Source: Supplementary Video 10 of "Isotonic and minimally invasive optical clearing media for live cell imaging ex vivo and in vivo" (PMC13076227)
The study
The authors develop SeeDB-Live, a saline or culture medium containing about 15% bovine serum albumin, meant to bring the refractive index outside cells closer to that inside them (about 1.363) while staying isotonic. They test it on cultured cells, organoids, acute brain slices and the living mouse brain.

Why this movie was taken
It belongs to the calcium imaging tests in acute olfactory bulb slices (300 µm thick) from young Thy1-GCaMP6f mice; this slice is postnatal day 11. Mitral/tufted cells express the calcium sensor GCaMP6f (grey, brighter when calcium rises). One field is filmed by two-photon microscopy (920 nm) at 150 µm depth, in a single panel. The label gives the solution: ACSF (ordinary artificial cerebrospinal fluid), then SeeDB-Live in ACSF. The printed clock is in seconds, from -452 to about 1386; zero is probably the solution switch, but this is not stated. Distinct images are about 4 s apart, estimated from the clock. No scale bar is visible, and no stimulus is mentioned.

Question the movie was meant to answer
What happens, if anything, to the GCaMP6f image and calcium signals at this depth when the bath solution is changed?

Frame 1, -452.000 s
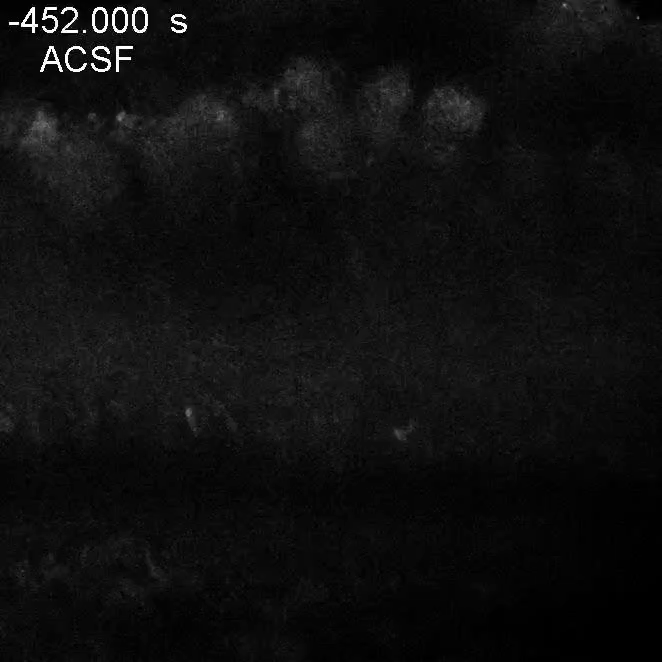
This slice preserves the input-output circuit of the olfactory bulb, and GCaMP6f marks its output neurons, the mitral and tufted cells. In the intact animal, olfactory nerve axons excite these cells' apical dendritic tufts inside glomeruli, seen here as the row of rounded, hazy patches. Below them, the wide, faint band is probably the external plexiform layer, where mitral/tufted lateral dendrites meet granule cell dendrites in reciprocal inhibitory synapses. A few small bright bodies at its deep edge are probably mitral cell somata; the darker tissue beyond fits the granule cell layer, whose own cells are largely unlabelled, and the faint strands there may be mitral/tufted axons. Cutting the slice removes nose input, but in other bulb slices mitral cells still fire spontaneously and glomerular tufts can be co-active.

In ACSF, the network looks dim: tufts blend into haze and only a couple of somata stand out. GCaMP6f is faint at resting calcium, and at 150 µm the refractive mismatch between cells and extracellular fluid scatters the excitation light, so dimness alone cannot mean silence, and one frame cannot show firing. The test is whether SeeDB-Live reveals more of these cells, and whether their calcium behaviour stays normal: a lasting rise everywhere could be optical, whereas brief, cell- or glomerulus-specific flashes would indicate activity.

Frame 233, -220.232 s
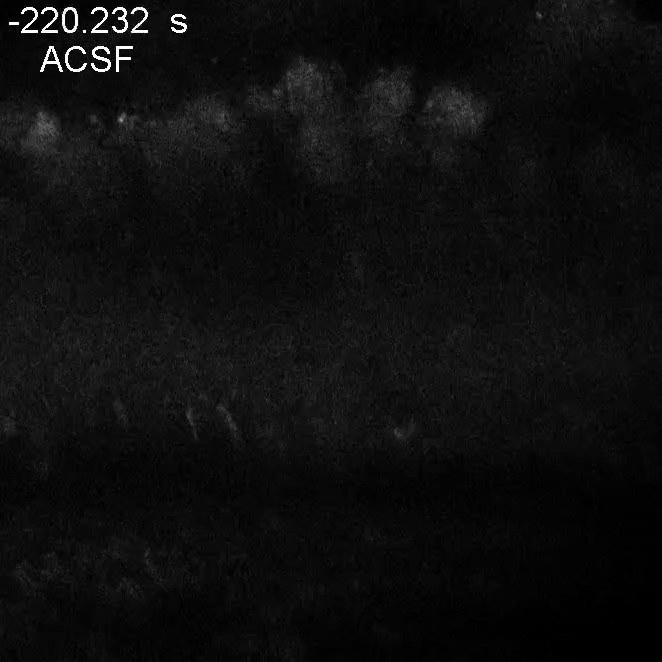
The output neurons are clearly active in plain ACSF, in brief events that belong to particular glomeruli. The broad, hazy glomerulus near the left end of the row brightens by 30-80% about three times a minute, for example at about -420, -396, -308 and -296 s, and each flash is usually gone one 4 s sample later. Its right-hand neighbour flashes too, sometimes with it (-396, -308, -236 and -224 s) and sometimes alone (-248 s), and the leftmost glomerulus joins a few. The central and right glomeruli hold nearly steady. A scattering or bath change should not single out one or two glomeruli and reverse within seconds, so calcium probably rises and falls in the tufts they contain. In other bulb slices, mitral/tufted cells of one glomerulus fire together through gap junctions and glutamate spillover, which would light the whole patch at once; co-activity of two neighbours suggests some coupling between glomeruli as well, though chance overlap is possible.

At the mitral cell layer, slim oblique profiles are clearer and one body has become a crescent. These changes are slow, and a small focal shift could explain them as well as calcium could, so I would not call them firing. With no lasting rise anywhere, this is a dim but active baseline.

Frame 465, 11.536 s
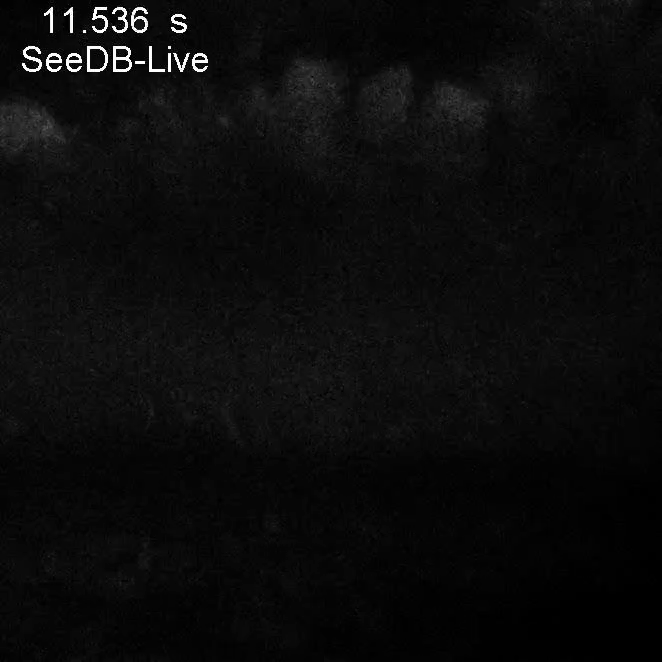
The left-hand glomeruli keep firing in ACSF right up to the switch. The broad one flashes repeatedly, including at about -132, -116, -104, -68, -48, -40 and -4 s, roughly doubling its brightness at -116 and -40 s; its right-hand neighbour joins at -116, -48 and -4 s, and the leftmost glomerulus brightens at -24 s. The central and right glomeruli stay nearly constant. Such repeats strengthen the case for spontaneous calcium events shared by the dendrites of one glomerulus.

The change at the switch to SeeDB-Live is different. It begins a few seconds before the label changes and builds steadily: every layer dims, the small bright profiles among the glomeruli fade, the leftmost glomerulus takes a broader outline, a faint patch appears beyond the last one, and the mitral-layer profiles weaken. A change in structure across all layers means a different plane is coming into focus. A higher-index bath shifts the focal depth (the authors report this for a related in vivo recording), and slice movement may add to it, so the dimming should not be read as silenced neurons. Nor is there clearing yet: albumin is a large protein that must diffuse through narrow, winding extracellular spaces, and reaching 150 µm should take minutes.

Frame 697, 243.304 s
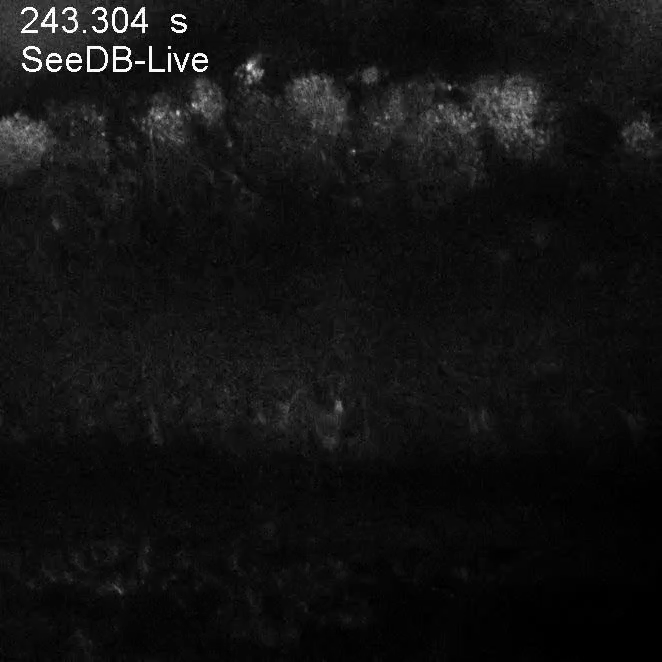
The output neurons gradually become more visible over about four minutes, first by a change of plane and then probably by clearing. By 30-50 s granular tufts appear left of centre and at the right end of the row, while the external plexiform, mitral and granule cell layers are still about 25-35% dimmer than in ACSF. New structures in a dimmer image fit a shifted focal plane better than clearing. The deeper layers then brighten steadily and regain their ACSF level only at about 200 s, a pace that fits albumin diffusing into the slice. More tufts, mitral cell somata and fine, probably axonal strands in the granule cell layer follow, sharper than in ACSF, as expected if a smaller index mismatch lets more excitation light reach focus. Higher calcium alone would brighten tufts but not sharpen them.

Activity continues throughout. A glomerulus left of centre lights at 47 s, in the dimmest period. The deeper lobe of the left-central glomerulus flashes at about 111, 167, 191 and 219 s, each time for about one sample. At 203 s several mitral somata and a probable tufted cell below the glomeruli are bright; by 243 s most have dimmed while glomerular detail persists. These are calcium transients, so the cells are probably still excitable.

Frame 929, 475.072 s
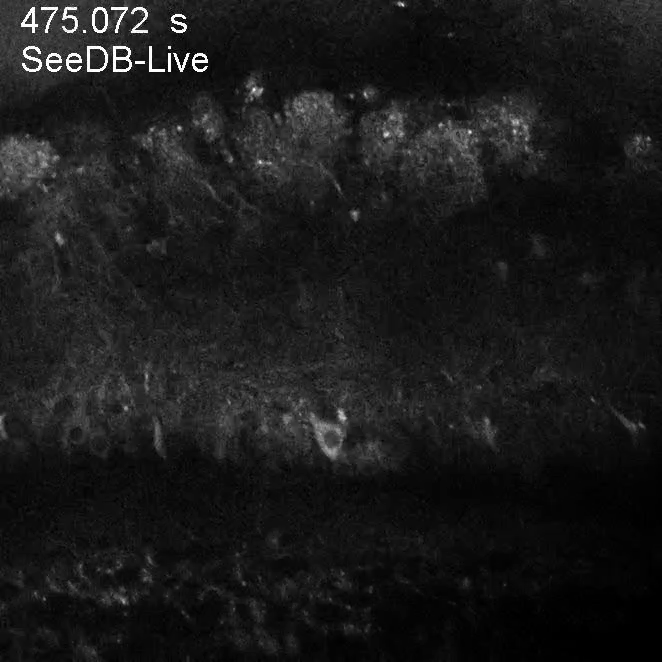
The mitral/tufted cells keep firing off separate, reversible calcium events while clearing brings finer parts of them into view. The deeper lobe of the left-central glomerulus is the most active patch, flashing at about 267, 279, 335, 371 and 387 s, the last with a mitral cell and its upright apical dendrite. A patch near the left end lights at about 319 s and is dim 4 s later, as the broad glomerulus there did in ACSF, so this kind of event survives the switch. Mitral cells also act singly: one with branching dendrites lights at 319 s then disappears, and its central neighbour is bright at 399 s, dim at 435 s and bright again at 475 s, its nucleus dark because GCaMP6f stays mostly in the cytoplasm. Dendrites below the leftmost glomerulus flare at 435 s and dim by 475 s. Spiking probably drives these rises as calcium enters through voltage-gated channels.

Slower, lasting gains in the granule-layer strands and tuft detail fit improving optics, with steady slice drift contributing. At 475 s, faint mitral somata and the external plexiform layer neuropil also brighten together, possibly from shared network activity, but one time point cannot separate this from clearing.

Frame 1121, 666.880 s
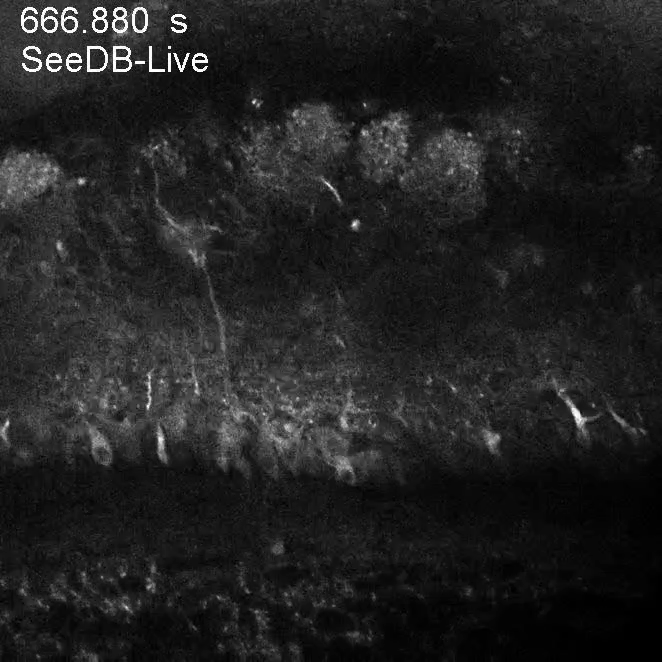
The deeper lobe of the left-central glomerulus fires repeated strong bursts, and individual mitral cells show calcium rises along whole dendrites. The lobe flares at 491, 519, 550 and 578 s, more than doubling its brightness and returning within about 4 s; at 519 and 550 s dendrites run from it toward bright mitral somata, and at 550 s its round upper neighbour flares with it. Sister cells sharing one tuft would produce such whole-tuft events. At 535 s several mitral cells light together instead, with a long dendrite left of the lobe.

Between these, a mitral cell left of centre lights again and again with its upright apical dendrite (483, 535, 571, 591-599, 611 and 635 s). At 667 s a probable tufted cell appears with its dendrite reaching a glomerulus. The long process descending from it may be its axon, or a mitral cell's apical dendrite passing by. Backpropagating spikes probably carry calcium entry along these dendrites.

The faint external plexiform glow at 475 s had dropped by 507 s, favouring brief shared activity over clearing. The mitral layer's gradual gain in detail fits further clearing, but glomeruli shift deeper and one near the right end fades, so drift still contributes.

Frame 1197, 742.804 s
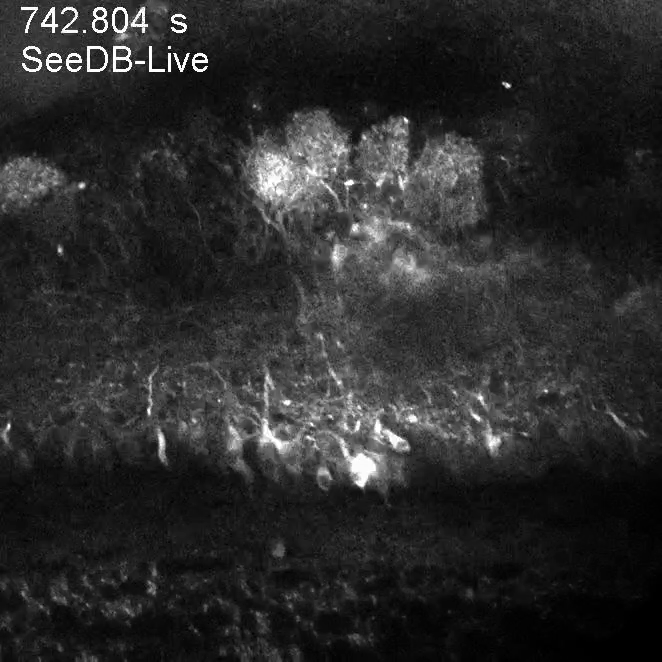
The output neurons now join in bursts that cross several glomeruli, besides the repeated bursts of one. At 687 s the left-central, middle and right glomeruli brighten together, with probable tufted cells and dendrites at their bases, mitral somata and plexiform neuropil. The deeper lobe of the left-central glomerulus then brightens at 703-707 s with dendrite segments below it and a mitral cell with an upright apical dendrite. It is stronger at 719 s, when dendrites emerge from its base but that mitral cell has dimmed, dark at 723 s and lit again from 731 s to a peak at 743 s. Such partly staggered recruitment fits sister cells coupled in the tuft by gap junctions and glutamate spillover.

The 743 s event spreads furthest: several mitral somata, probable tufted cells below neighbouring glomeruli and external plexiform neuropil light together. The leftmost glomerulus and granule-layer strands barely change, so this is calcium, not clearing. Spread probably involves synaptic excitation between glomeruli.

The central mitral cell is bright at 679, 687, 711 and 739 s, but not obviously when the lobe peaks. It may serve another glomerulus or be inhibited through granule cells; timing alone cannot decide.

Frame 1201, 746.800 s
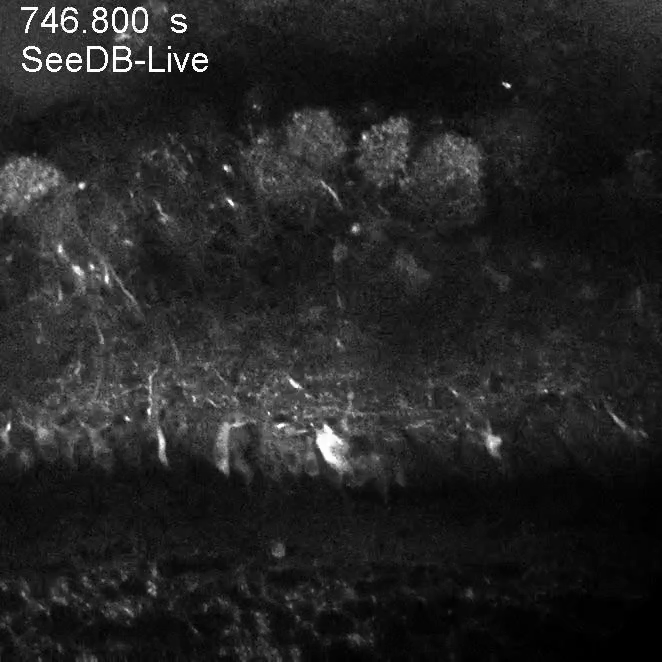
Within about 4 s the shared burst ends and a different set of output neurons becomes active. Calcium falls in the left-central glomerulus, the dendrites leaving its base, the probable tufted cells below its neighbours, and the brightest mitral soma. GCaMP6f decays in well under a second or so after brief firing, so this drop suggests that spiking stopped soon after 743 s.

Meanwhile, oblique dendrites below the leftmost glomerulus light up, along with mitral somata beneath them. Another mitral cell brightens with its side process, and a large central one flares just beside the soma that went dark. The leftmost tuft itself changes little, so its link to those dendrites is only positional.

The granule-layer strands and several mitral profiles hold still, ruling out drift or clearing. The handover could reflect granule cell-mediated lateral inhibition, spreading excitation, or simply independent bursts; 4 s sampling cannot tell. Either way, excitability and fast recovery persist in SeeDB-Live.

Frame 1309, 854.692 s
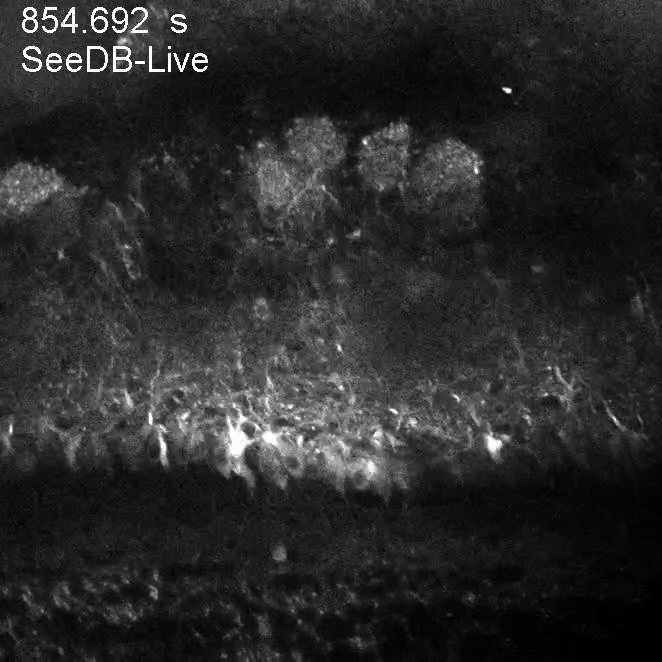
The output neurons pass activity between small groups, then produce another burst shared across much of the mitral layer. At 763 s a probable tufted cell lights with its dendrite, beside a fan-shaped tuft left of centre that has dendrites descending from it. At 767 s the deeper lobe of the left-central glomerulus flares with a mitral cell below it. At 779 s a group of mitral somata lights with probable tufted cells, and by 783 s that set is dark and a tufted cell with a dark nucleus is bright farther left. At 807 s several mitral cells and another tufted cell fire together. Activity then thins, with single central mitral cells lit at 819 and 835 s and a lone tufted cell at 851 s.

Within one sample, by 855 s, many mitral somata and the external plexiform dendrites around them brighten, along with the deeper left-central lobe and, faintly, tufted cells. Granule-layer strands hardly change, so this is calcium, not clearing. Spikes spreading along lateral dendrites probably contribute to the neuropil glow. The same lobe lit in the 743 s burst, suggesting it joins recurring network events, though it need not start them.

Two mitral profiles stay bright throughout, perhaps from high expression or raised resting calcium.

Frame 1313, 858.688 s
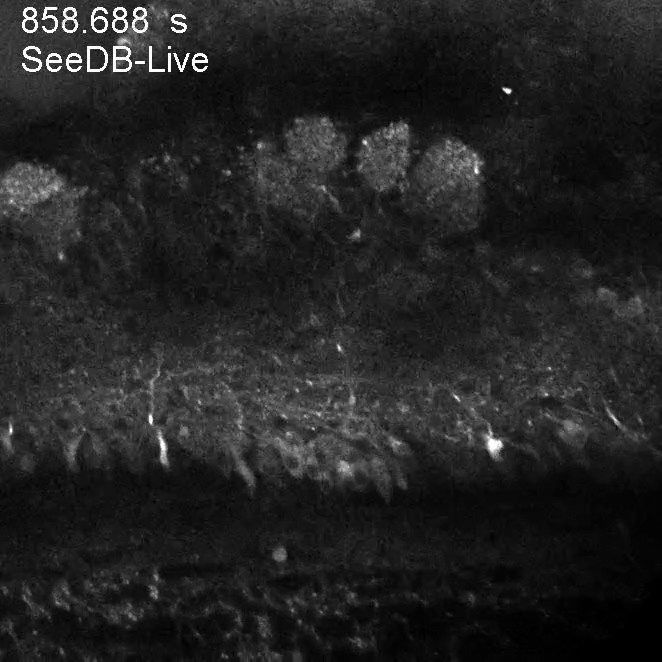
The shared burst collapses within one roughly 4 s sample, so spiking in most of its participants has probably stopped and calcium has been pumped back out. The brightest central mitral somata and their branching dendrites almost vanish, as do the ring-shaped probable tufted cell above them and the dendrites left of centre below the row. The external plexiform glow drops too, leaving thin lateral dendrites visible.

In the left-central glomerulus, only the deeper, left part fades by much (about 40%), while its round upper part changes by only about 10%. These are probably two glomeruli, and the bursts belong mainly to the deeper one.

Meanwhile, tissue just beneath the leftmost glomerulus brightens, and two probable tufted cells and a mitral soma appear at the right end. As at 747 s, activity shifts to other output neurons, whether by inhibition or independently. Stable granule-layer strands argue against drift. The two persistently bright mitral profiles outlast this burst too, consistent with high expression or sustained calcium.

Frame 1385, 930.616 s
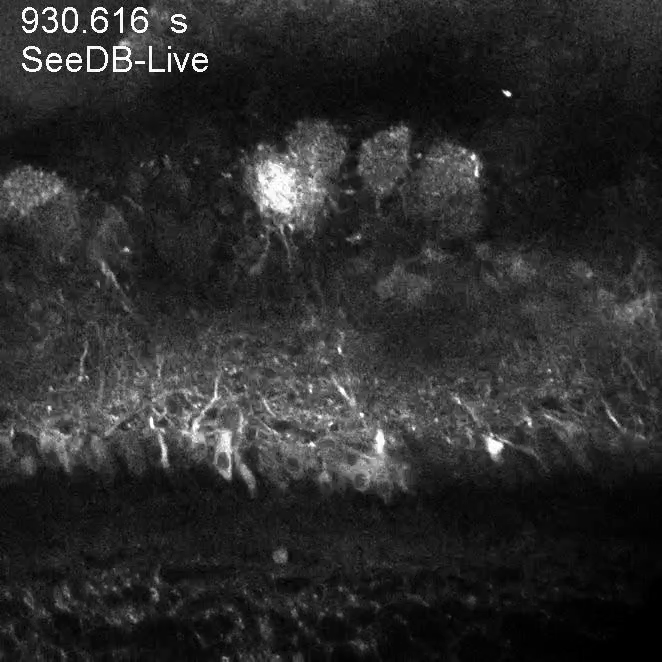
The output neurons produce two different shared events separated by a lull, so network bursts here do not recruit a fixed set of cells. First, the fan-shaped glomerulus flares at 867 s and single central mitral cells light in turn: one soma at 871 s, then a star-shaped neighbour with its apical dendrite at 883 s. By 895 s that cell, an adjacent one and many dendrites crossing the external plexiform layer are bright, with both left-central glomeruli raised, the deeper one more. Backpropagating spikes probably fill these dendrites with calcium. By 907 s most are dark, one mitral soma with a dark nucleus stands out, and 915-919 s is quiet.

The second event builds over about 8 s. The deeper left-central glomerulus rises from 923 s, mitral somata and plexiform dendrites join at 927 s, and at 931 s the glomerulus flares to more than three times its resting level, with dendrites at its base, plexiform neuropil and probable tufted cells beneath glomeruli to its right. Its round neighbour hardly changes, supporting two separate glomeruli. Such intense tuft calcium probably reflects strong glutamatergic drive within that glomerulus, perhaps with dendritic spikes. The other glomeruli and granule-layer strands do not brighten, so clearing cannot explain it.

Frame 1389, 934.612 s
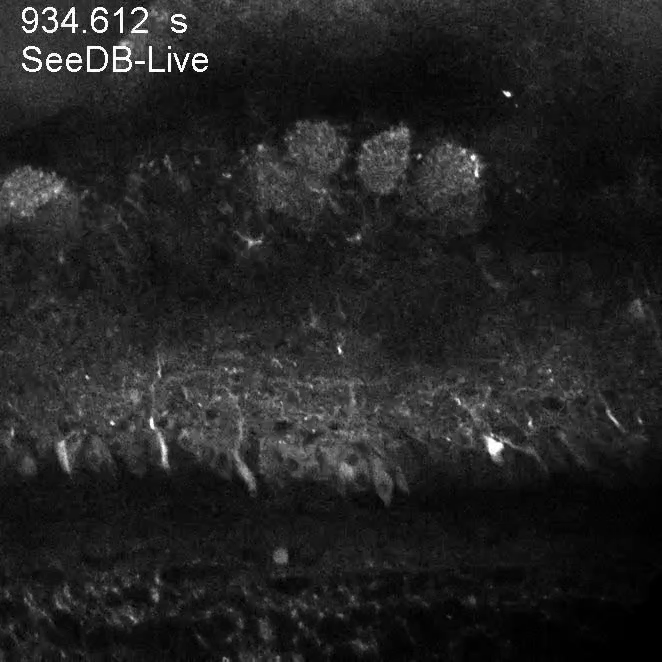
The strongest flare of this glomerulus so far ends within about 4 s, so even an intensely active tuft clears its calcium quickly. The deeper left-central glomerulus drops back to the level of its neighbours. The dendrites at its base, the probable tufted cells farther right and the brightest central mitral somata with their branching dendrites darken too. Spiking has probably stopped, with pumps and exchangers removing calcium; glutamate uptake and inhibition from periglomerular and granule cells may help end such bursts. This full recovery argues against calcium overload in SeeDB-Live.

The shutdown is not total. A central group of mitral somata keeps a moderate glow, a mitral soma farther left brightens, and a small branched profile, probably a dendritic branch point, appears beneath the glomerulus that went dark. These cells may be firing separately or lagging behind the burst. The round neighbouring glomerulus, the granule-layer strands and the persistently bright mitral profiles hold steady, arguing against drift.

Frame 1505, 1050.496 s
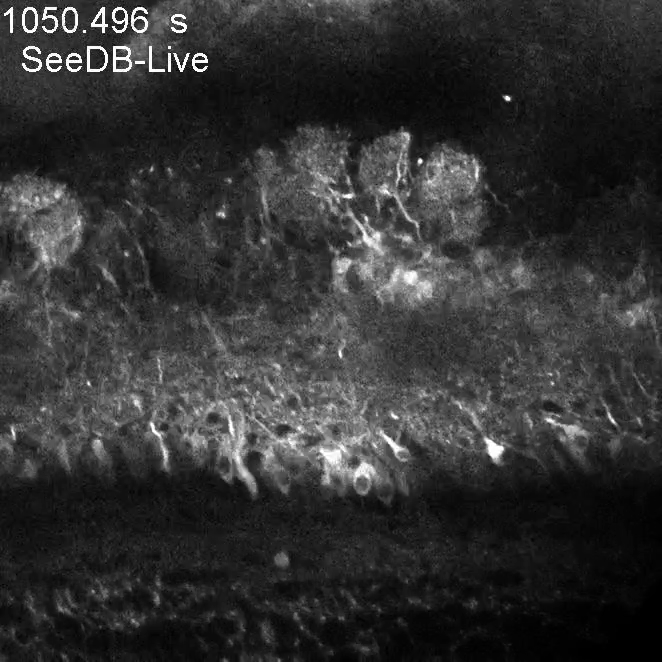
The output neurons run through several local events and then the widest shared burst yet. At 939 s a left-hand group fires together: several mitral cells, the dendrites above them, the fan-shaped glomerulus and a tuft to its left. One of its mitral somata stays bright until about 979 s. At 967-975 s the fan-shaped and deeper left-central glomeruli brighten with a central mitral soma, and at 995 s many mitral somata and surrounding plexiform dendrites are bright; 1011 and 1031 s are quiet. At 1039 s a single probable tufted cell lights with its dendrite running into the right-end glomerulus.

At 1050 s a cluster of probable tufted cells lights beneath the central glomeruli, with apical dendrites climbing into them, alongside many mitral somata, plexiform neuropil and tuft tissue beneath the leftmost glomerulus. In other bulb slices, external tufted cells burst spontaneously (PMC5776129) and excite mitral cells, apparently through glutamate spillover (PMC8664379), so they could drive this event, but the sampling cannot show who fired first.

The deeper left-central glomerulus does not flare, so it is not required for network bursts. The granule-layer strands neither move nor brighten, so calcium best explains the event.

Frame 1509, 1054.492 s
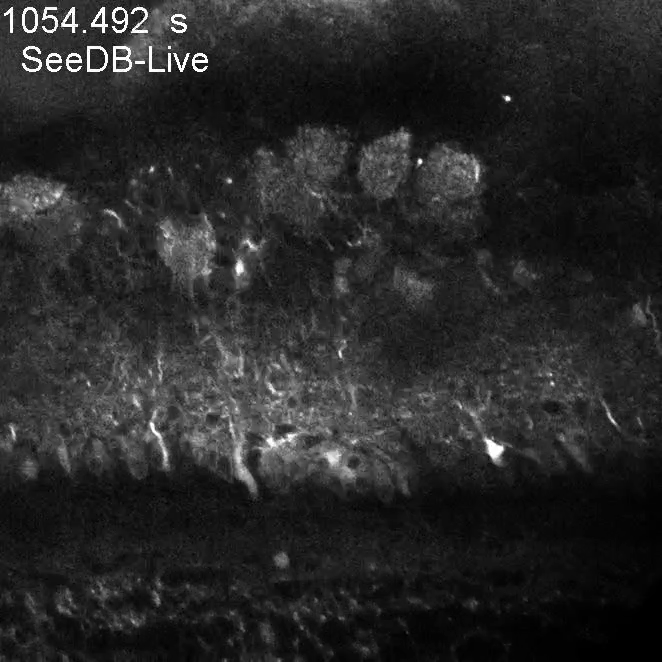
The widest burst breaks up within about 4 s, and activity passes to a different glomerulus. Calcium falls in the cluster of probable tufted cells and in the apical dendrites they sent into the central glomeruli, so their spiking has probably stopped. Two central mitral somata fade, and plexiform neuropil dims most on the right.

To the left, the fan-shaped tuft seen at 763 s lights up as a whole glomerulus, with a compact, probable tufted cell and a branching dendrite beside it. A branched mitral dendrite also brightens, and neuropil beneath this tuft stays moderately raised. The new glomerulus may have been recruited by spreading excitation or released from inhibition; this sampling cannot decide.

The deeper lobe under the leftmost glomerulus darkens while the upper part stays lit, so they are probably two glomeruli with separate inputs. Granule-layer strands and the persistently bright mitral profiles hold steady, arguing against drift and showing that recovery remains fast in SeeDB-Live.

